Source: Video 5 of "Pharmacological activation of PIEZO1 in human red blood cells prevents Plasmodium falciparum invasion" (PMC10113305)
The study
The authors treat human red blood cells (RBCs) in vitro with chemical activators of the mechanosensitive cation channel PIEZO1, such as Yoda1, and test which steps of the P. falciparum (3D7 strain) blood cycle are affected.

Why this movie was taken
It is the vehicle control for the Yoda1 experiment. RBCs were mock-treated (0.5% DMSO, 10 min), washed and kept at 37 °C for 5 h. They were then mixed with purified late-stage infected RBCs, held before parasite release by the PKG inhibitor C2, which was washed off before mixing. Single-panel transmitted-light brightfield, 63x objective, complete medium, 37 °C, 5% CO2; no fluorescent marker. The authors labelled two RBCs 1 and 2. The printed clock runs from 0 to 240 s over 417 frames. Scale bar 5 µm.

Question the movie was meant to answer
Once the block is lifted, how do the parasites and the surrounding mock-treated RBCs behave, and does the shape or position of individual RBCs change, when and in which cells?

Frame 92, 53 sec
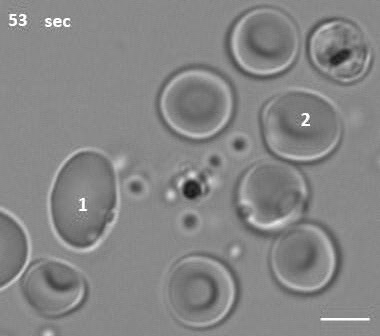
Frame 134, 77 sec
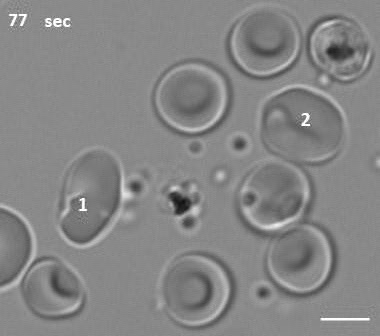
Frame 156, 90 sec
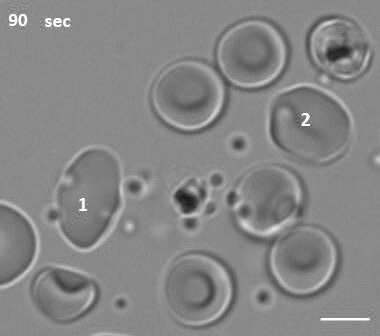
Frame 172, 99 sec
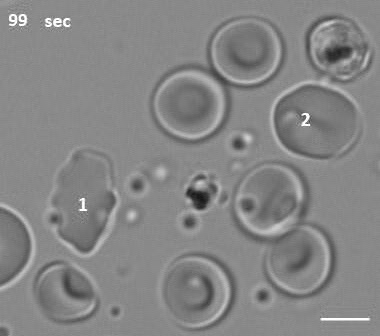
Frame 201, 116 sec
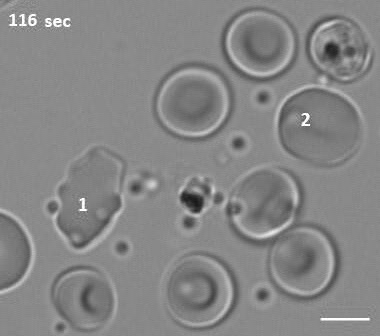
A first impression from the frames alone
RBC 2 becomes a wide, dimple-less disc that may be flat rather than spherical. Frames: RBC 2 starts as an oval with an eccentric dimple. It loses the dimple by about 134 s and stays smooth and round to 240 s. Its projected outline is at least as large as at the start and looks somewhat larger. RBC 1 also has a uniform face without a dimple at 0 s, and when it later tips, its sharp part is a slender rod. Inference: a missing dimple in this optical setup need not mean a swollen sphere. RBC 2 may have flattened or spread, as well as or instead of swelling. A sphere of this width would need more membrane than a normal red cell has. The form lasts at least 100 s, so it is not recovery to a disc.

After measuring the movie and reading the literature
Tilted red cell levels and loses its dimple
One labelled red cell, first seen tilted with an off-centre dimple, becomes a wider smooth disc that is far too wide to be a sphere, so its lost dimple does not show that it rounded up, but the movie cannot tell how thick or how truly flat it is.

What cannot be settled comes first: this is one cell in one movie, with no height, volume or substrate-contact data. The cause, and any link to invasion, are untested.

What is seen is clear. RBC 2 (1 of 1 labelled cell) begins as an 8.3 x 7.1 µm oval with an off-centre dimple and ends as a smooth 8.85 x 8.2 µm disc. Its outline goes from 45.6 to 56.0 µm2, mostly between 58 and 86 s, while 2 of 2 tracked neighbours stay between 37.8 and 39.8. Dimple contrast falls from 10.3 to 4.1. The neighbours' rims do not change together with it, so the stage did not refocus.

The firmest conclusion is what the cell is not. A sphere of this width needs about 224 µm2 of membrane and 315 fL; a disc under 2 µm thick needs only ordinary red-cell membrane and volume. A swollen lens of up to 114-153 fL also fits, so modest swelling stays open.

Much of the widening is probably levelling. At first one side of the rim is dark outside and the other bright outside, along the short axis, as expected of a tilted disc. Levelling a 30-degree tilt would give about 52 µm2. Against tilt alone, the long axis grows by 7%, and a levelled cell should show a central dimple. Focus can hide part of one: in one Video 6 cell a focus step cut contrast from about 14 to 8. RBC 2 falls lower, and does so after its rim has flipped, so some true flattening is likely but not proved. The remaining outline gain, about 7%, is the size of the measurement error.

Evidence on sticking is mixed. Edge fluctuation drops, but a neighbour's does too; motion does not drop and the cell slides about 0.9 µm in 50 s. Light absorption was too confounded to measure thickness.

The reader's comparison with RBC 1's rod is weak, since that cell had crenated and partly lifted by then. More useful is that RBC 1 lacked a dimple at 0 s, before it deformed.

The authors call RBC 2 invaded, but Fig. 4 shows only RBC 1 and no passage read describes RBC 2's shape. The nearest paper opened reports that about a quarter of 3D7 invasions do not crenate. What is left as new is one description of a smooth disc. None of four other movies repeated it, and only one of those could have. Its value is as a caution against reading dimple loss as sphering.

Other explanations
Not mutually exclusive.
1. Tilt and height change alone, dimple hidden by defocus or facing the glass: 0.3. For: most of the outline gain; a focus step in Video 6 cut dimple contrast from about 14 to 8 (1 cell). Against: lower residual contrast, small centre-annulus difference (-10 against -16), longer long axis.
2. Partial swelling to a convex lens as a contribution: 0.2. Membrane of 135-150 µm2 at this outline could hold up to 114-153 fL, so it is not excluded. The interior's mean darkness drops from -18.7 to -13.8, as thinning would give, but defocus alone also lightened the Video 6 cell (about -26 to -22.5), so neither side is settled.
3. Sphere: 0.02, excluded by geometry.
4. Adhesive spreading: 0.15. For: progressive rim flip; tracked-edge fluctuation falls from 1.28 to 0.28 px. Against: a neighbour's edge noise also fell (0.64 to about 0.3), rim motion does not fall (0.135 to 0.129 µm per frame), and the cell slides about 0.9 µm in 50 s.
5. Post-invasion response replacing crenation: 0.12. For: bright spot at the edge at about 20-25 s, change about 35 s later, authors call the cell invaded. Against: 1 cell; RBC 1 had the dimple-less look before deformation; I could not follow a parasite inside.
6. Stage focus drift or repeated frames: rejected by 2 of 2 neighbours and by frame differences.

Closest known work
Nearest: PMC4344246 (opened, passages). Filmed invasions: echinocytosis follows 76.7% of 3D7 invasions, starts on average 31-38 s after internalisation, and cells return to biconcave in 5-10 min. Same: an invaded cell that does not crenate is expected in about a quarter. Left as new: only the description of one such labelled cell as a smooth, dimple-less disc.
PMC8206130 (opened, passages): 3D imaging; surface area falls and reduced volume rises after invasion, towards a more spherical form. Differs: true 3D data; RBC 2 is not a sphere, though a modest rise in volume ratio would not be seen here.
PMC7644091 (opened, passages): brightfield staging of deformation, internalisation and echinocytosis; no flat disc in passages read.
PMC3798278 (opened, passages): simulated biconcave and sphered red cells spreading on an adhesive surface, in under a second. Differs: about 30 s here and the cell still slides.
PMC10113305: source, opened.
PMC11944040: search result only, not opened.

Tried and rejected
- Contour on the bright ring gave a false 42% area gain, since that ring lies inside the edge early and outside it late; replaced by the midpoint edge.
- Whole-window registration made RBC 2 look immobile because the printed label pinned it; replaced by masked rim registration.
- Light deficit as a thickness or haemoglobin gauge: total about 600-623 early and 740-757 late at wide margins. It should be constant for one cell, so it is not reliable here.
- Two trackers failed, the lower-right cell and the upper cell at the start; the upper cell also tumbled (bright-ring area varied), so neither is a control.
- Following the bright interior spot as a parasite: fades near 130 s.
- Video 6 dark-pixel outline rose about 4% and the midpoint outline fell about 6% over the focus step: focus has no 23% effect there, but it was one cell.
- A check stopped on an error.

